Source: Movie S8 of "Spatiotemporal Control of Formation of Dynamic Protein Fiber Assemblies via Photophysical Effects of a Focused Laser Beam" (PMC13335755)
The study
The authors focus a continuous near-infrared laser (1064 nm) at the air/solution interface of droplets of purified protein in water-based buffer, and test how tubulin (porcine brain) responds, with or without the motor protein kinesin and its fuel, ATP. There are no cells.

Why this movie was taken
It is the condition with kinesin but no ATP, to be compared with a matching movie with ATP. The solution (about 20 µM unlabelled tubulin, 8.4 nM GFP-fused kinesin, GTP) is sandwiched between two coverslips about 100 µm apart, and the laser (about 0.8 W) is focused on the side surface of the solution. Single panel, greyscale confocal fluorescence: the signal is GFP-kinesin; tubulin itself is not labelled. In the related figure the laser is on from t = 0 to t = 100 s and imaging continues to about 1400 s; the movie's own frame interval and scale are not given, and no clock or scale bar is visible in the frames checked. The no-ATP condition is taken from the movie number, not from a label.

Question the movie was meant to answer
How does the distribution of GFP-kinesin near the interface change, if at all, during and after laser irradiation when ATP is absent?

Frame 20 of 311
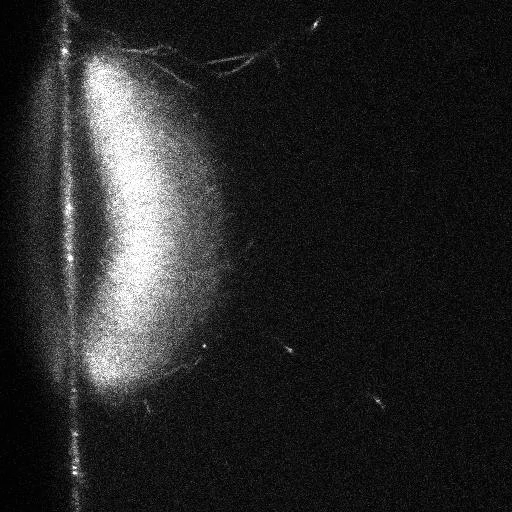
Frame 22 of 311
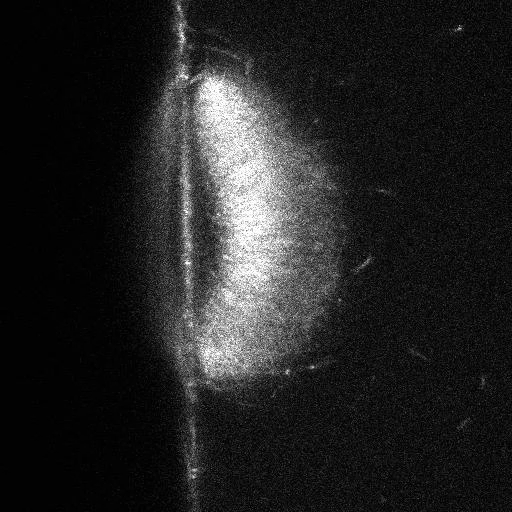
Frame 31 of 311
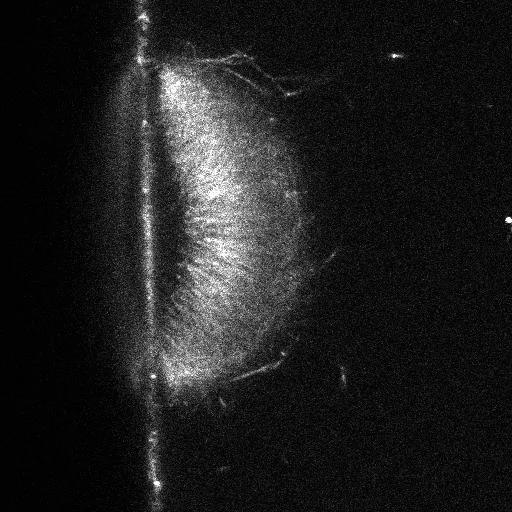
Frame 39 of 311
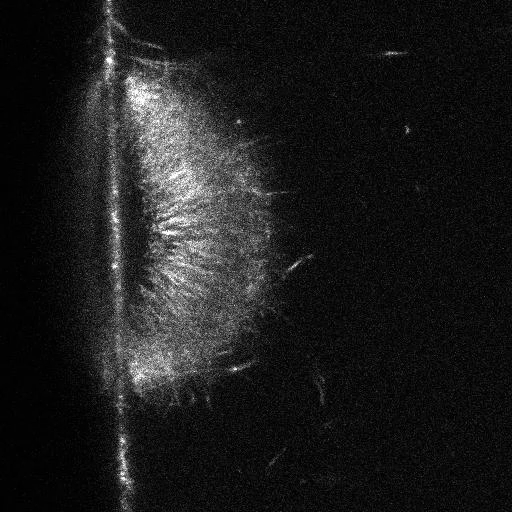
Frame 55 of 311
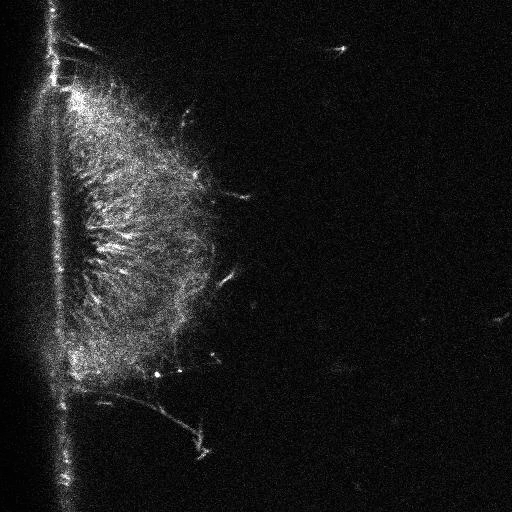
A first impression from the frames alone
A nearly smooth kinesin-rich mass becomes a radial fan, then a coarse mesh of separate bundles. Seen: the interior is almost featureless at frame 20, finely striated at 31, split into thick strands by 39-48 and a tangled mesh by 55-73. Notes match the margins of frames 45-51 to frame 22 and of 57-66 to frame 23, yet the interior differs at matched focus, so focus alone does not explain it. Established: tubulin with GTP can form microtubules, and crowding or crosslinkers can bundle them. Inference: ordering and coarsening continue apparently without ATP-driven walking, perhaps mostly after the laser stops if timing is even. Tubulin is unlabelled, and early detector saturation may hide existing strands.

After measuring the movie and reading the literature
Faint strands sharpen; they do not clearly thicken
In one glowing protein mass, radial strands that were already faintly present became several times clearer at matched depth, with no clear sign of thickening, and the later change from fan to mesh is at least partly the microscope moving to another depth.

What cannot be tested comes first. Tubulin is unlabelled, only one no-ATP side-view series exists, and there is no z-stack over time. Everything below is one aggregate in one movie, and its cause is open.

A laser focused at the edge of a tubulin solution builds a dense mass that gathers GFP-kinesin. The first reader saw it go from smooth to radial fan to coarse mesh, and inferred ordering and coarsening without ATP. The sequence is visible, but its parts differ in standing.

The strands do gain contrast. Texture shared by consecutive frames rises from about 7 grey levels at frames 21-22 to 17 near frame 50, while mean brightness falls from 173 to about 100. Clearing haze would not raise absolute amplitude. Focus was swept around frames 18-25, which allows a depth test: 4 of 6 early frames, in two planes, carry a much later pattern. Frames 21, 22 and 24 match 46-49 (r 0.24-0.35, nulls up to 0.10); frame 23 matches 61-64 (r 0.23, null 0.07). Frames 19 and 20 do not match a distant plane. Gap and height agree for frame 22. Focus alone is therefore not the cause.

The same test shows that the strands were already there, at 12-21% of later relative contrast by slope, or about a third by paired frames. This partly meets the reader's own refutation criterion. Saturation did not hide full-strength strands: late texture painted on frame 22 with its noise and clipping gives r 0.84, against about 0.4 observed.

Coarsening is not supported in matched planes, where half-width goes from 2.8 to 2.1 px, and from 2.6 to 2.7 px later. Against this, width and first-minimum lag rise modestly across frames 36-74 while depth drifts, so slight coarsening remains possible.

The fan-to-mesh change is at least partly depth. Anisotropy falls from 0.24 to 0.06 during a refocus at frames 70-75, and the mesh of 72-73 recurs at 108 with r 0.76-0.77. The earlier decline, frames 44-68, mixes time and drift.

The best reading, at 0.55, is a molecular change on a scaffold already in place: kinesin redistribution, polymerisation or unresolved bundling. Early optical loss in the dense body is a serious rival (0.4). Three other movies give no clean repeat.

The paper prints the sequence in Fig. 4a without comment and calls the aggregate static. Motor-free radial order (PMC7147791) and passive bundling (PMC13308056) are known. What is left is modest. Unsaturated two-colour z-stacks with labelled tubulin would decide it.

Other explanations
A) Coarsening, thin strands merging into thick bundles: no broadening in the matched planes, but width and first-minimum lag do increase modestly across drifting depth, and merging below about 4 px full width is invisible. 0.2.
b) Optics only (scattering, aberration or haze in a dense bright body): haze alone leaves absolute strand amplitude constant, yet it rises from 7 to 17 grey levels; scattering or refraction is not excluded. 0.4 as the main cause of the contrast rise.
c) Saturation hiding full-strength strands: against it, the simulation; a minor contribution is likely. 0.05.
d) Focus alone: for the contrast rise, against it, texture-matched depth, though residual depth mismatch could lower the slopes somewhat. For the fan-to-mesh step, accepted as the main cause at 0.7.
e) Photobleaching: would lower strand amplitude, and the ROI mean is near flat from frame 80 to 300 (80 and 84). It may add to the early fall in mean; my line-brightness proxy was cut off and is unused.
f) GTP- or trace-ATP-fuelled kinesin motion: the buffer holds 1 mM GTP (Methods 4.7); weak GTP use by kinesin is from general knowledge, not found in my search. Mesh static between 72-73 and 108. 0.05. Methods 4.7 lists 1 mM ATP for Figs 3-4 without a separate no-ATP recipe, so absence of ATP rests on the figure label.
Rivals overlap and need not sum to 1.

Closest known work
PMC13335755 (source, opened): nearest; prints the same sequence in Fig. 4a, no analysis of interior contrast.
PMC7147791 (opened passages): nearest other paper; motor-free radial microtubule spherulites from dense tubulin with GTP, growing over minutes. Same: motor-free radial order. Differs: heated, evaporating droplet; no kinesin reporter; no contrast gain in a preformed mass.
PMC13308056 (opened passages, preprint): condensates bundle microtubules by capillary forces. Same: passive bundling. Differs: TPX2/BuGZ condensates, individual bundles.
PMC10367440, PMC10876603 (abstracts only): crosslinker or CPC condensates make microtubule bundles or asters. Differs: true crosslinkers, here 8.4 nM K560 kinesin.
Left as new: the depth-matched contrast gain on strands already present, in one aggregate.

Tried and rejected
Saturation-only account (simulation). Focus-only account of the contrast rise. Coarsening by strand width and spacing: unsupported in matched planes, with modest widening across drifting depth kept as counter-evidence; first-minimum lags before frame 29 are noisy. Pattern matching of group averages in a smaller ROI gave weak r (0.05-0.3) for most distant pairs because depth drifts, though frame 22 vs 49-51 (0.22) and 23 vs 66-68 (0.21) already stood out. Eye matching of figure panels to frames gave no consistent clock, so no rates are quoted. Bleaching proxies were cut off and not used. Five searches found no report of this contrast gain.

